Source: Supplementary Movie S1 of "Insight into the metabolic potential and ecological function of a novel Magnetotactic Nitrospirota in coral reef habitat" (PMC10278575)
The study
The authors describe an uncultured magnetotactic bacterium, strain XS-1, from coral reef sediment of the Xisha Islands (South China Sea) kept in the laboratory for about 5 years. They combine light and electron microscopy with genome sequencing to study its structure, motility and metabolic potential.

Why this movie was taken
It is part of the basic description of motility. Freshly collected, magnetically enriched XS-1 cells, small and vibrioid, are filmed in a hanging drop with a magnetic field applied. Imaging is differential interference contrast on an Olympus BX51; there is no fluorescent marker. The paper says the edge of the droplet is in view; it is probably the boundary at the right. The red dots are an overlay, probably a single-cell track from the MTrackJ plugin of ImageJ, which the authors used to measure velocity. Single panel, 86 frames; scale bar 20 µm. No clock is printed, and the frame interval and field direction are not stated for this movie.

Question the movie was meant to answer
How do XS-1 cells move in an applied magnetic field, in what direction and how fast?

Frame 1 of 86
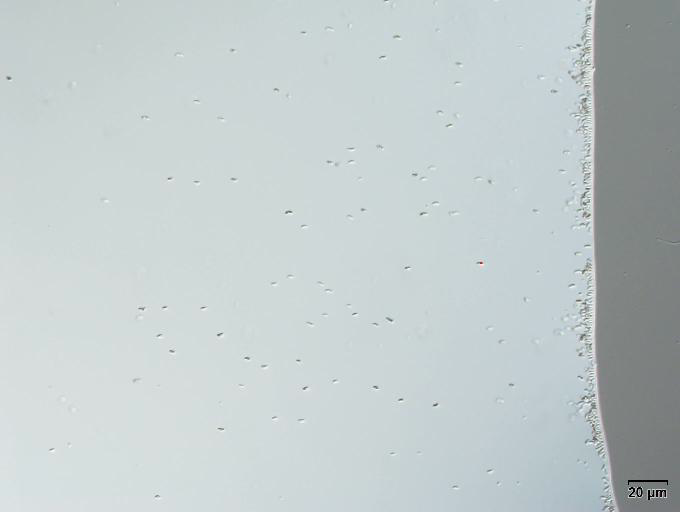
XS-1 is a vibrioid bacterium that couples a built-in compass to a swimming motor. In magnetotactic Nitrospirota generally, membrane-enclosed magnetite crystals, typically bullet-shaped, line up in chains along the cell and give it a permanent magnetic dipole. The field only turns the cell, and a uniform field cannot pull it along; flagellar rotation supplies the thrust. In sediment, this alignment is thought to reduce the search for a preferred oxygen or redox level to a roughly one-dimensional path, with chemical sensing choosing the direction. The hanging drop tests that combination by asking which way aligned cells swim and how fast.

The population already looks oriented and partly sorted. Most free cells, each a few micrometres long, lie with their long axes roughly parallel to one another and pointing toward or away from the drop edge, as expected if their dipoles follow a field along that line. Many more cells are packed in a band against the air–liquid boundary, probably swimmers that arrived earlier with one preferred polarity and were stopped there. Evaporation-driven flow or a response to oxygen could also enrich the edge, and a single frame cannot exclude either or show motion. One free cell near the edge carries the first tracking mark.

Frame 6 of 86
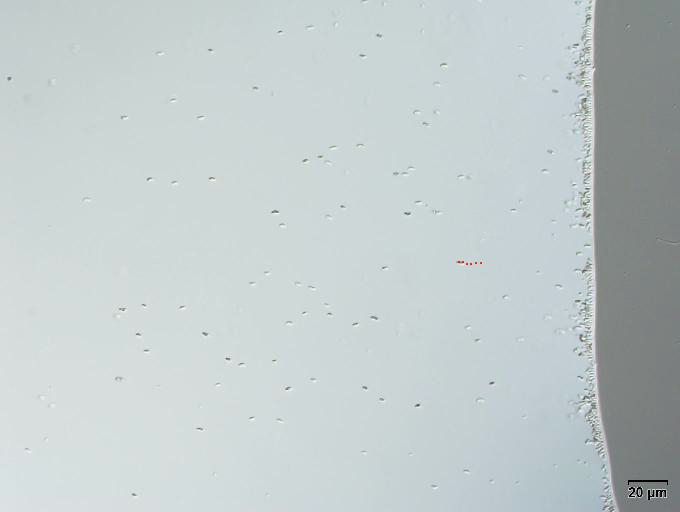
XS-1 cells are swimming away from the drop edge on nearly parallel paths along their body axes, so the population shares one swimming direction as well as one axis. The tracked cell covers about 11 µm in five frame intervals, roughly 2 µm per interval. Other free cells advance about 7–12 µm. That spread argues against simple drift in a uniform current; individual flagellar thrust with dipole-set heading fits better. The tracked path wobbles slightly and one large curved cell changes its apparent tilt as it advances, probably because the body rolls during flagellar propulsion.

One dark cell at the far side stays at one point, yet its body turns from frame to frame, seen end-on, then along the common axis, then across it. It is probably tethered to the glass with its motor still running. A tethered cell cannot report flow.

The dense edge band stays in place. My earlier suggestion that its cells arrived with the preferred polarity now needs a condition: the field may have been reversed before filming, releasing swimmers while others remained stuck. Alternatively, the band may hold cells of opposite polarity or ones retained by oxygen; no U-turn is visible to decide.

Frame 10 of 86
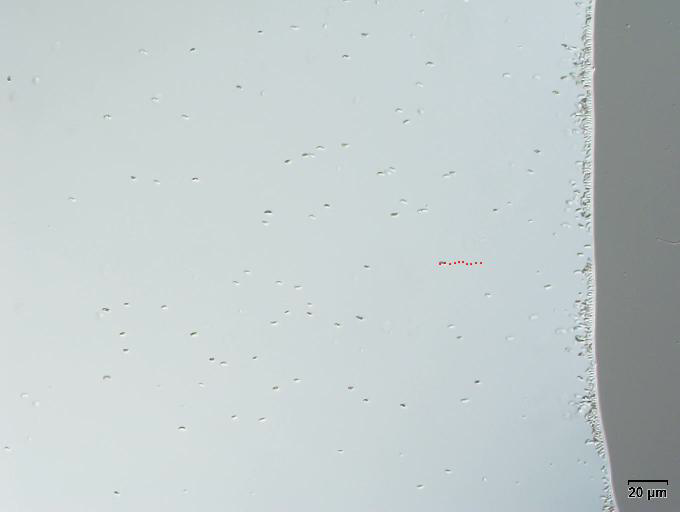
XS-1 keeps up a steady, one-way run away from the drop edge, with no visible reversal or stop among the cells I can follow, so both the magnetic heading and the flagellar drive persist. The tracked cell adds about 9 µm in four intervals, close to its earlier pace of roughly 2 µm per interval. Most of the other swimmers I can follow cover about 6–10 µm.

The best evidence for self-propulsion is a pair of neighbours in mid-drop: a smaller cell moves about 8 µm and draws level with a large dark cell that moves only about 4 µm. Shared flow should carry such close neighbours similarly, unless they lie at different depths. The slower cell may have weaker thrust, more drag or contact with a surface.

The track still undulates by under a micrometre, compatible with a shallow helical path, although manual marking error could be that large. The edge band persists without clear release of new swimmers, which leaves its origin unresolved.

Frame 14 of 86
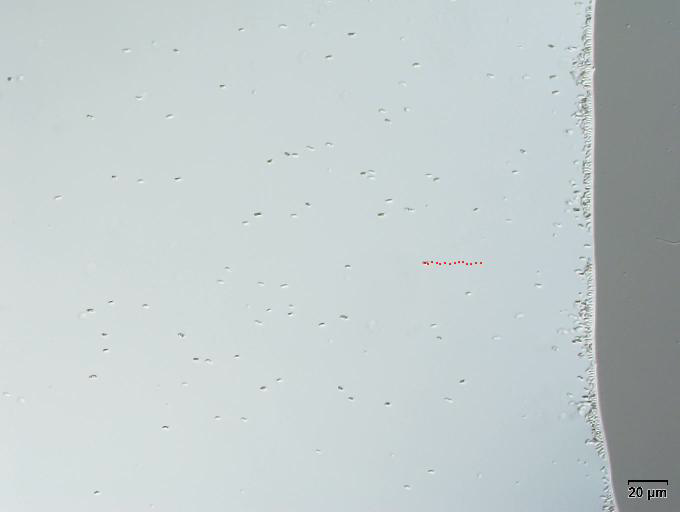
XS-1 cells keep swimming away from the drop edge in a fixed direction, so the dipole continues to hold their heading while flagella supply the thrust. The tracked cell adds about 9 µm in four intervals, still roughly 2 µm per interval; most others I can follow cover about 5–10 µm, with no reversal visible.

The mid-drop pair strengthens the case for self-propulsion: the smaller cell has now overtaken the large dark one, advancing about 10 µm against 5 µm, so their difference in speed persists. At the far side, a faint defocused cell closes on the pinned dark cell, which keeps turning on the spot: it points across the common axis, then end-on, then along a tilt within these few frames. Its motor is probably active and its body tethered, with the tether and motor torque overriding magnetic alignment; it could also be a weakly magnetic cell.

At the outer margin of the edge band, two loose cells appear to have moved about 6 µm into the drop, so a few cells may be leaving after all. The packed layer remains, however, perhaps held by surface contact, opposite polarity or an oxygen response.

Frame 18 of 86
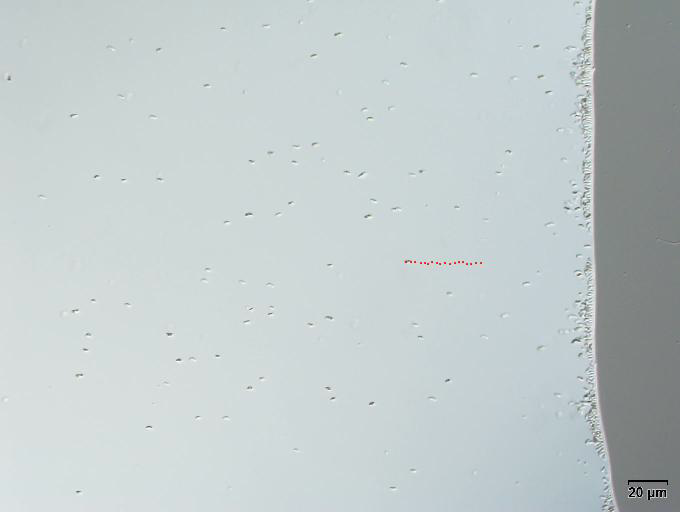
XS-1 still runs away from the drop edge, but two swimmers lose their forward motion. The tracked cell covers another 9 µm or so in four intervals, and most swimmers I can follow advance about 6–10 µm. The large dark cell in mid-drop again makes only about 4 µm, while its smaller neighbour pulls further ahead.

In one cluster, a cell that had been swimming at about 2 µm per interval stops advancing around frame 14 and slides about 4 µm across the common axis while the others swim on. In a second group nearer the edge, another swimmer slows almost to a halt by frame 18. Both had effective thrust until then, so a paused motor or contact with a surface fits better than a permanently weak cell. Elsewhere, a swimmer just behind a neighbour shifts roughly 4 µm sideways as it advances about 8 µm, perhaps through helical swimming or close-range hydrodynamic interaction. The dipole orients a cell but neither propels it nor rigidly fixes its path.

Several loose cells outside the edge band advance steadily inward by about 4–7 µm, strengthening the idea that some leave it, although the packed layer does not visibly thin.

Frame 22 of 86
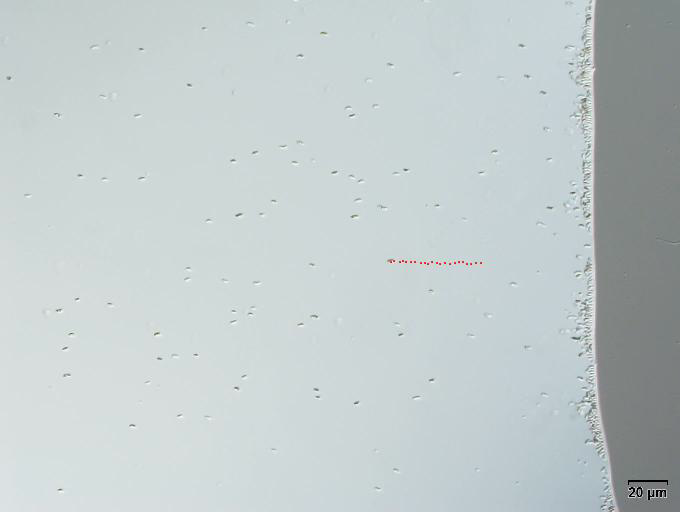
XS-1 cells keep their one-way run: the tracked cell adds about 8 µm in four intervals, still near 2 µm per interval, and most swimmers cover about 7–10 µm. The large dark cell again manages only about 5 µm while its smaller neighbour makes about 9 µm, so the speed difference looks like a lasting property of each cell.

In mid-drop, what looked like one large cell resolves into two: one swims on by about 5 µm, while the other gains almost no ground and shifts about 3 µm sideways. The two were separate at frame 14, so a swimmer passed over a stalled neighbour and this is not division. The stalled cell had itself been swimming at about 2 µm per interval until roughly frame 16, which suggests a motor pause or surface contact. The cell that stopped earlier in the nearby cluster still stays behind as its neighbours leave, so swimming in XS-1 can switch off without the body losing its alignment.

At the edge, a dark cell pulls steadily clear of the band's loose fringe by about 9 µm, the clearest departure so far. Fringe cells can therefore join the inward run, while the packed layer remains held by an unknown cause.

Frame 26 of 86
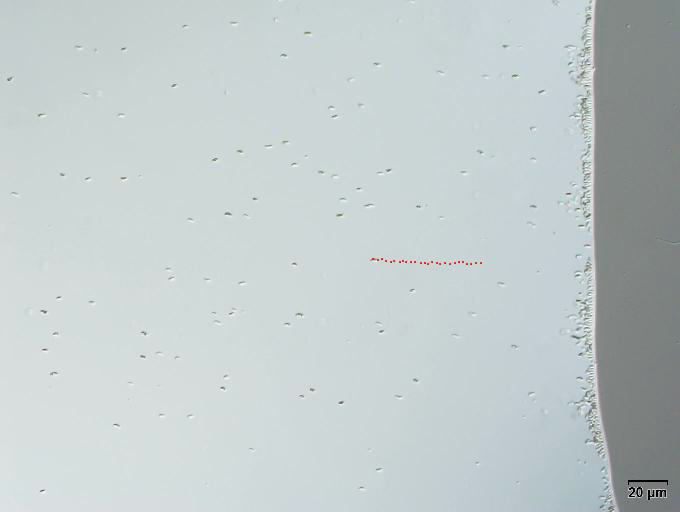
Most XS-1 cells hold the same inward run, so neither the magnetic heading nor the flagellar drive has changed in them. The tracked cell adds about 9 µm in four intervals, and most swimmers I can follow cover 6–10 µm.

Another swimmer now stops. In the lower mid-drop, two cells lying side by side come apart: one swims on by about 8 µm while the other makes only about 2 µm and then halts, after running at about 1.4 µm per interval since the start. Surface attachment or a motor pause would explain such an abrupt loss of advance; its companion, alongside, is unaffected. Nearer the middle, the cell that stalled by frame 18 still gains almost no ground and slides about 4 µm across the common axis, always to the same side. A steady one-sided slide is unlike diffusion. Slow flow at its depth, or a body rolling along a surface, could produce it.

Near the edge, the dark cell that left the fringe advances another 8 µm, yet another loose cell stays put. Leaving the band therefore seems to depend on each cell's motility, polarity or attachment.

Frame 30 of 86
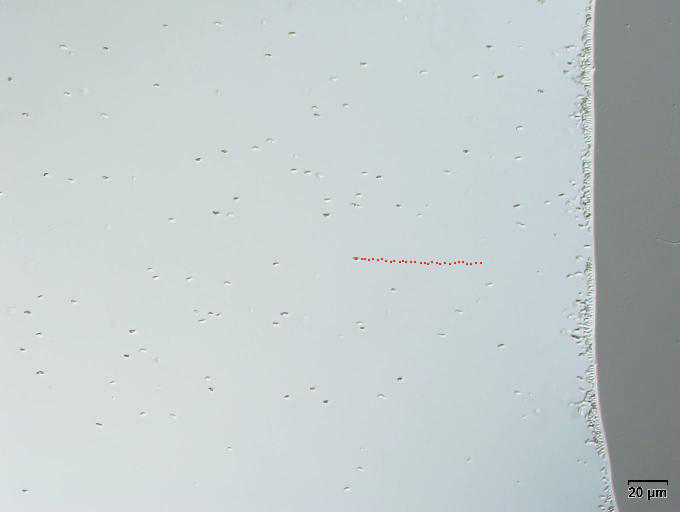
XS-1's inward run continues unchanged: the tracked cell adds about 9 µm in four intervals, again near 2 µm per interval, and most swimmers cover about 7–10 µm. A swimmer pulls about 10 µm away from a tiny speck, but the speck shows no visible Brownian jitter, so it is probably stuck to the glass or the optics and cannot report flow. Neighbouring cells at unequal speeds remain the better evidence for flagellar propulsion.

In the mid-drop group, the stalled cell still makes almost no headway, slides about 3 µm farther across the common axis and briefly tilts away from it as a neighbour swims past. It has now slipped about 10 µm to one side since it stopped swimming, too steadily for chance jostling by passing wakes alone, although rolling of a curved body could change its apparent tilt. Nearby, a dark cell makes about 5 µm and slips sideways by 3 µm while its partner advances about 8 µm, so pairing does not equalise their speeds.

Two more fringe cells appear to move 5–7 µm inward, but the packed band shows no clear thinning.

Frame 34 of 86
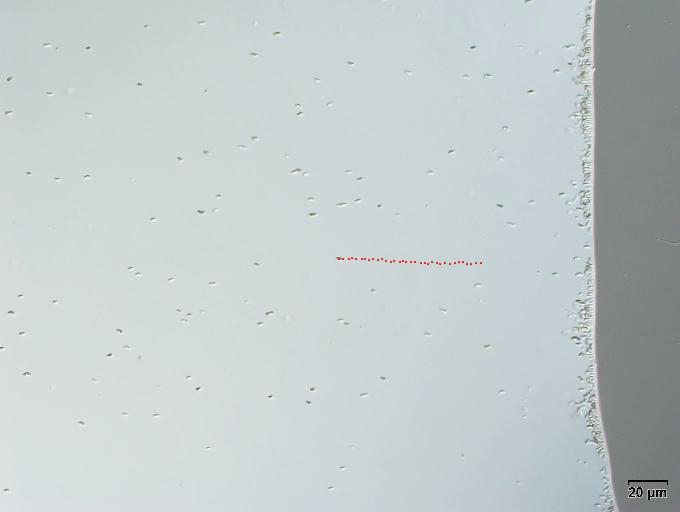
XS-1's dipole is holding swimmers on a remarkably straight course. The tracked cell adds about 9 µm, bringing its run to roughly 71 µm over 33 intervals, with only about 2 µm of net sideways displacement. Rotational Brownian motion tends to turn a small swimmer away from its heading, so magnetic torque is probably correcting it continually. The average pace remains just over 2 µm per interval; without the frame interval, it cannot become a speed in µm/s.

Three stalled cells are overtaken or approached. In the lower mid-drop, one stays put while a dark swimmer passes it, covering about 9 µm. Above the track, another gains no ground as a neighbour moves about 6 µm and reaches it. Next to the track, a third makes almost no headway and slides about 3 µm sideways as a close neighbour advances 6–7 µm. All three were swimming earlier, so they have stopped rather than lacked flagellar drive from the start. The lower one behaves as if attached. The two that slide are not rigidly fixed, so their lack of advance argues against a current along the swimming axis at their depth.

Near the drop edge, some loose cells advance 5–8 µm, but at least one stays put and the packed band remains.

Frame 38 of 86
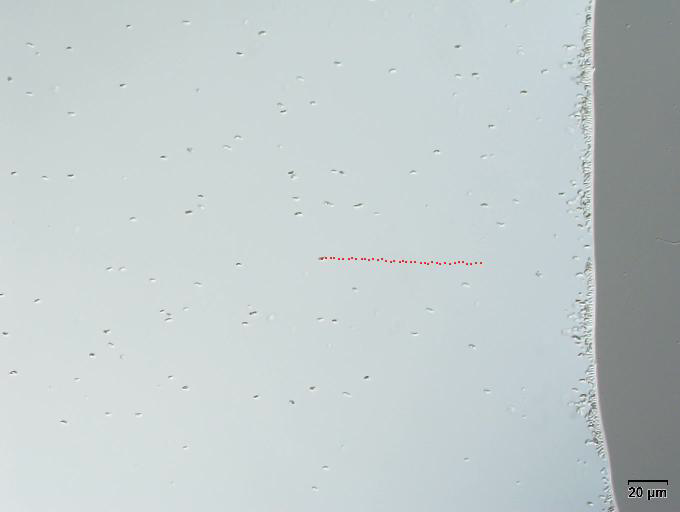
XS-1's aligned swimmers keep running inward and catching up with cells that have stopped. The tracked cell adds about 9 µm, and most swimmers make 6–9 µm.

Just above the track, a swimmer covers roughly 9 µm along the common axis and ends overlapping a cell that gains no ground, so the two look like one long body. Another swimmer, higher up, closes about 7 µm and slides alongside a dark cell that advances only about 2 µm. Separate cells can thus briefly pass for one large cell, as they did around frames 18–22.

The two stopped cells differ. The overtaken one above the track shifts another 2 µm sideways; in about 20 intervals without headway it has slid some 15 µm, always to the same side and much faster across the axis than the swimmers around it. It slid little while it swam, so a uniform flow is unlikely; slow flow at a different depth or rolling along a surface is possible. The lower mid-drop cell stays almost fixed, as if attached. Neither encounter visibly turns the swimmer back, and the edge band persists.

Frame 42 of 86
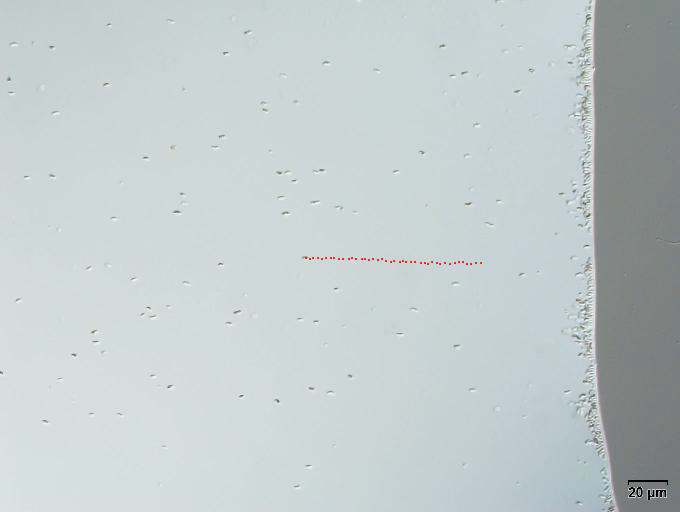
XS-1's swimmers again cover about 7–10 µm inward, and one stalled cell sets off again. The tracked cell adds roughly 8–9 µm, bringing its nearly straight run to about 88 µm over 41 intervals at an undiminished pace.

In the long overlapping body nearer the track, both members advance about 8 µm and no cell is left behind. The member that had made no headway for about 20 intervals has therefore resumed forward motion, just as a swimmer reached it. Its motor may have restarted, or contact may have freed it from a surface; either way its stop was reversible.

In the overlapping group higher up, a dark cell pulls about 6 µm ahead while another gains almost no ground and shifts 2–3 µm sideways. Equal drift would not separate them. In the pair beside them, the trailing cell swerves about 2 µm and returns toward its partner's line while closing in, perhaps through helical swimming or their shared flow. The lower mid-drop cell remains fixed as a swimmer approaches, still consistent with attachment. The edge band persists.

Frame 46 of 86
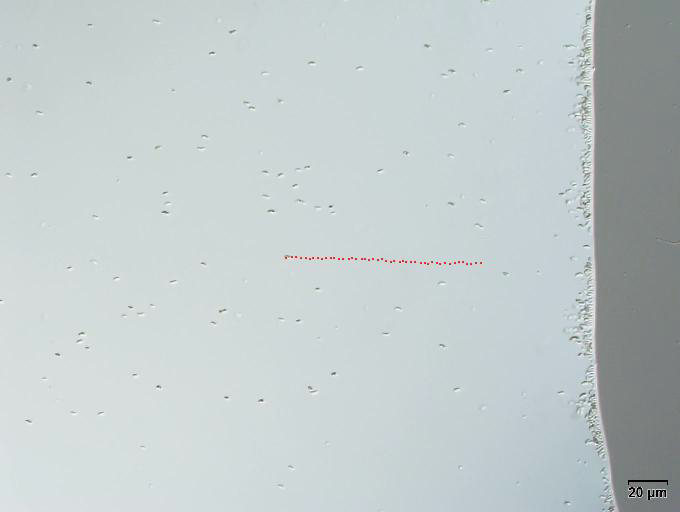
XS-1's aligned run continues without fatigue or reversal in most cells: the tracked cell adds roughly 9–10 µm, reaching about 98 µm in 45 intervals, still near 2.2 µm per interval. Most swimmers cover about 7–9 µm, so flagellar drive and magnetic heading both persist.

Propulsion is not constant in every cell. In the cluster above the track, a cell trailing close behind another begins at nearly its leader's pace, then stops advancing at about frame 45. It gains about 3–4 µm against the leader's 7 µm and begins to shift sideways. Its motor may have paused, or crowding or surface contact may have stopped it. Near the edge, a pale cell that had swum well over 50 µm inward also slows to a halt. A nearby swimmer in the cluster briefly looks upright yet keeps advancing, consistent with rolling or a transient tilt corrected by magnetic torque.

The cell in this cluster that stopped much earlier slides another 2 µm or so across the axis in small steps of one sign, so slow local flow or rolling on a surface fits better than diffusion. The fixed lower mid-drop cell stays put as a swimmer reaches it. The edge band persists.

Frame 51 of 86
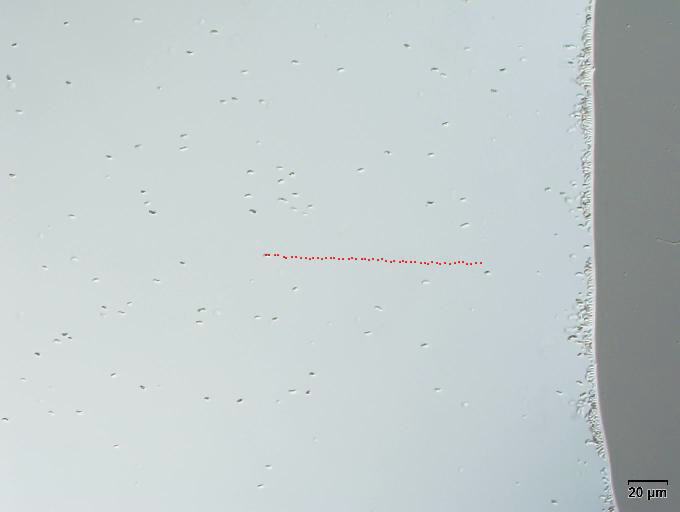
XS-1's swimmers keep running inward: the tracked cell adds about 11 µm in five intervals, unchanged at about 2.2 µm per interval. Farther inside the drop, three cells that started almost abreast have fanned out, advancing about 11, 10 and 7 µm with the large dark cell last. A shared field gives them a shared axis, while thrust and drag probably set each cell's speed.

Heading is less strictly shared within groups. In a trio of swimmers farther inward, one advances about 9 µm but veers 5 µm sideways toward a neighbour, faster as it closes in. Flow generated by its neighbours could draw it over; a persistent tilt or helical path could too.

The cell above the track that stalled around frame 45 makes no headway at all and slides about 3 µm across the axis. An earlier-stalled neighbour slides about 4 µm to the same side, and one swimmer shifts similarly while still advancing. Losing forward motion thus seems to expose a common sideways movement; a small local flow could explain it. The lower mid-drop cell moves barely 2 µm as its visitor passes and leaves, consistent with loose attachment. One fringe cell moves about 7 µm inward; the band persists.

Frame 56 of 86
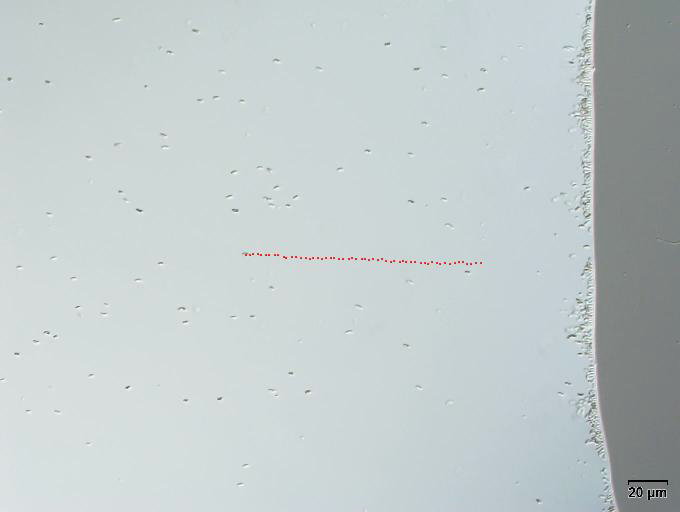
XS-1's aligned swimmers hold both pace and rank. The tracked cell adds about 10–11 µm in five intervals, taking its run to roughly 118 µm with no slowing, and most others cover 9–13 µm. The three cells farther inside that had fanned out spread further, advancing about 12, 10 and 6 µm, in the same order as before. Such lasting differences suggest each cell's own thrust and drag, not chance encounters.

Cells that have stopped provide the contrast. Nearer the edge, the pale cell that halted around frame 46 stays put as its companion pulls about 10 µm away. The lower mid-drop cell, a swimmer until about frame 23, does not move measurably, so it is probably attached.

In the cluster above the track, two stalled cells gain little or no ground and both slip about 2–3 µm across the axis, while swimmers beside them keep their lines. That weakens my suggestion of shared local flow, unless the cells lie at different depths; off-axis weak swimming or rolling against a surface remains possible. At the edge, one departed cell runs another 11 µm inward, but the packed band persists.

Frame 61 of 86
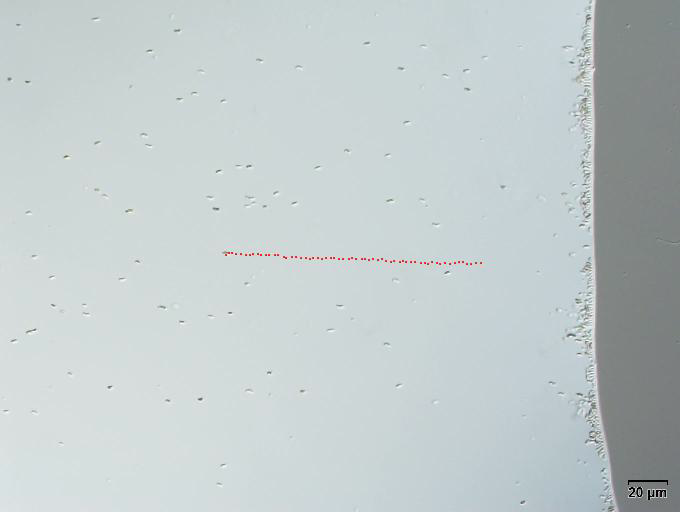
XS-1 cells trade places between swimming and standing still. In the lower mid-drop, the dark cell that had stood fixed for about 35 intervals starts forward again around frame 59 and gains 2–3 µm, so its attachment or motor pause was reversible. A little nearer the track, another dark cell that had swum about 97 µm at roughly 1.7 µm per interval stops abruptly around frame 57, while its large curved companion swims on. The same cell can thus be a swimmer or a stalled cell at different times.

Most cells are unaffected. The tracked cell adds about 10 µm in five intervals, reaching about 128 µm, and the three cells farther inside keep their ranking, advancing about 13, 11 and 5 µm.

Above the track, two stalled cells gain no ground yet both slip nearly 3 µm across the axis in the same direction. Such matching displacement makes independent diffusion or wakes unlikely and partly revives a weak flow at their depth, although neighbouring swimmers keep their lines. In the trio farther inward, a trailing swimmer crosses its leader's line, then closes until the two look like one long body, through a helical path or hydrodynamic attraction. The edge band persists, though a few fringe cells are moving off it.

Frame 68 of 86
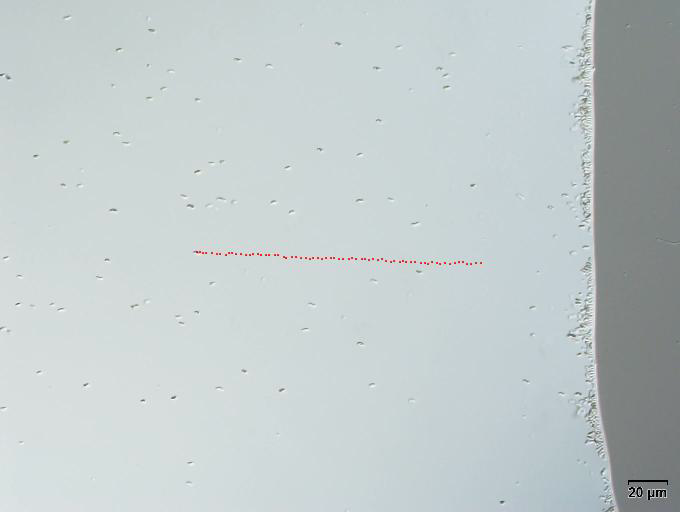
XS-1's swimmers hold their inward run: the tracked cell adds about 14–15 µm in seven intervals, bringing its path to roughly 142 µm at an almost unchanged pace. The dark cell in the lower mid-drop that set off again around frame 59 is now fully under way, gaining about 10 µm at roughly its former speed of 1.4–1.5 µm per interval. Its thrust therefore survived the long stop, which argues that it had been held or paused and not damaged.

Nearer the track, the cell that stopped around frame 57 stays fixed while a neighbour swims about 17 µm and passes it. The large dark cell again lags, with 8 µm.

Two stalled cells above the track still gain no ground and both slip about 4–5 µm toward it. Farther inward, a faint, defocused cell slides about 9 µm across the axis the opposite way while two swimmers pass it, making 13–17 µm. One uniform flow cannot explain both directions; flow varying with place or depth, or rolling against opposite surfaces of the drop, could.

The long body I saw in the inward trio briefly resolves into two cells advancing together, which supports overlap. A few loose fringe cells run 13–14 µm inward, but the band remains.

